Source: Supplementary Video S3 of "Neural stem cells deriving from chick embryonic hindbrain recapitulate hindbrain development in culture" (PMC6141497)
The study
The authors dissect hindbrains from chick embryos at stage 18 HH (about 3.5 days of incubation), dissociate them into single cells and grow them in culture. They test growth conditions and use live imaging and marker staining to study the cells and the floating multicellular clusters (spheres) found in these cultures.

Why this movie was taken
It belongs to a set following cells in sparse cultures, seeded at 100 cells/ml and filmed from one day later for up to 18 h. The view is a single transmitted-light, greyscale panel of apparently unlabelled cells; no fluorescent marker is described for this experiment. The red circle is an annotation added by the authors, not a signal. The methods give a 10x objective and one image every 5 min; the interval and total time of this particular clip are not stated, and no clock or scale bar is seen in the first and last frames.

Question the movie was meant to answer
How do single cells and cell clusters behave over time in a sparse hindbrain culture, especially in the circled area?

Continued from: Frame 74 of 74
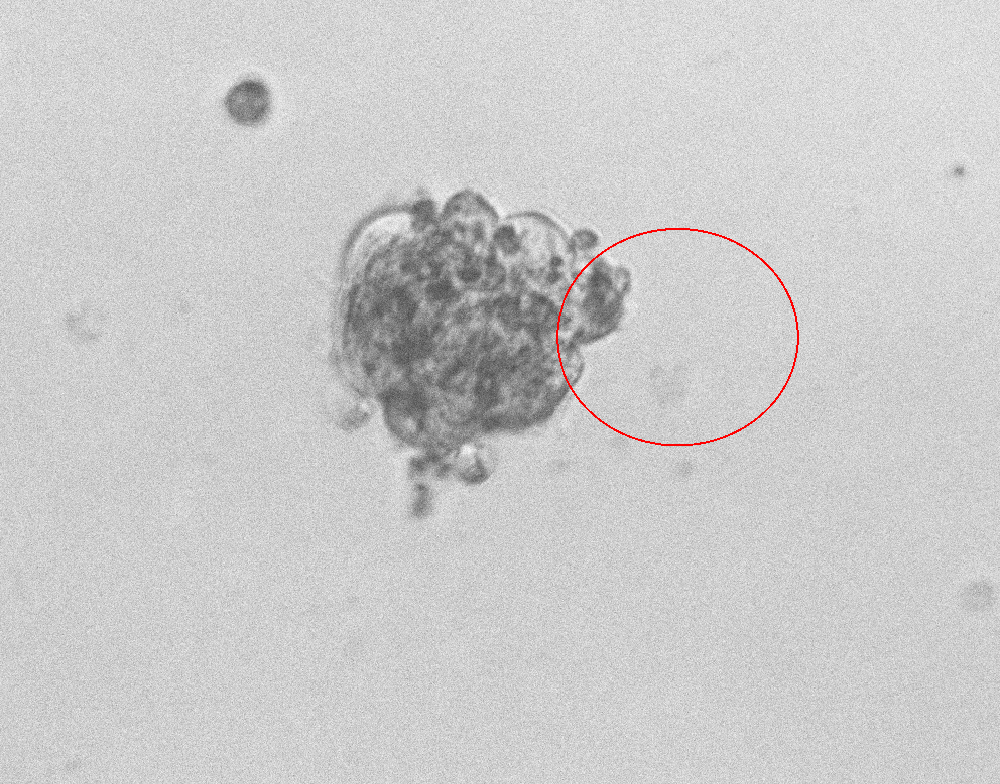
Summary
Hindbrain progenitors, stripped of their neuroepithelium, here stay together as a floating, lobed cluster that meets other cells by rolling and drifting. Times assume the 5 min interval in the methods, giving about 6 h. The cluster first touches or overlaps the circled cell without holding it (frames 9-12, about 40-55 min), then reverses its roll (from about frame 14, about 1 h 5 min). A fine strand appears between the circled cell and the cluster's edge (frames 20-24). A small cell, probably the end of the cluster's own chain, leaves that edge, or stops overlapping it, and pairs with the circled cell (frames 24-30, about 2-2.5 h). The cluster reaches this pair at frames 38-39 (about 3 h 10 min). The pair follows its retreat at frame 41 and is no longer separate by frame 44 (about 3.5 h). Small cells then ride on that flank through repeated reversals to the end, probably held by cadherins or sticky matrix. Another nearby cell pales, collapses to a dark remnant (frame 33) and is not captured, even when a body carried by the cluster reaches it (frames 72-73). The cluster stays lobed, without clear compaction or visible division.

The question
The movie answers this partly. In the circled area, a cell that is almost still for the first half of the movie pairs with another small cell (frames 24-30), and the cluster then contacts and probably captures them (frames 38-44). Their shared movement at frame 41 is the best evidence, because a free body nearby drifts back while the pair follows; cells carried on the flank in frames 67-74 support lasting attachment. Thus even a sparse culture can let a cluster gain cells by aggregation, so sphere growth alone would not prove clonal origin. The cluster's starting size, about seven cell diameters one day after seeding, points the same way, given a cycle of about 12 h in chick neural tube (PMC6051746). Contact does not guarantee capture (frames 9-12, 72-73). The faint round shape near the capture site appears while the outer cell is still visible, so it is probably unrelated, but identity was lost during overlap (frames 43-58), and whether both cells joined is not certain. Integration is not shown.

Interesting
1. Thin-walled clear domes persist through the movie (frames 1, 20, 52, 74). They could be fluid-filled cysts, suggesting that the cells retain epithelial polarity. I am moderately sure they are pockets, less sure of polarity; swollen, dying cells are an alternative, and the pale bodies with dark caps resemble the cell that paled and collapsed (frames 24-33). Confocal staining for ZO-1, aPKC and N-cadherin, with a viability dye, would test this.

2. The cluster rolls in bursts and reverses (frames 12-21, about 50° back between frames 14 and 19), carrying its surface into contact with neighbours. Local flow seems likeliest, but contraction or cilia remain possible; my confidence is low. Cells stuck to the dish cannot report flow, so tracer beads, fixed clusters as passive controls, and blebbistatin would separate these.

3. A faint strand joins two small cells before they come together (frames 20-26), and a thin bridge is also seen as the first encounter parts (frame 10). Other neural stem cells adhere through filopodia, which needs actin, whereas membrane adhesion does not (PMC3367915). I am fairly sure the cells approach, but unsure the strand drives it. Membrane-labelled imaging at higher magnification, with actin inhibition or laser cutting of the strand, would test this.

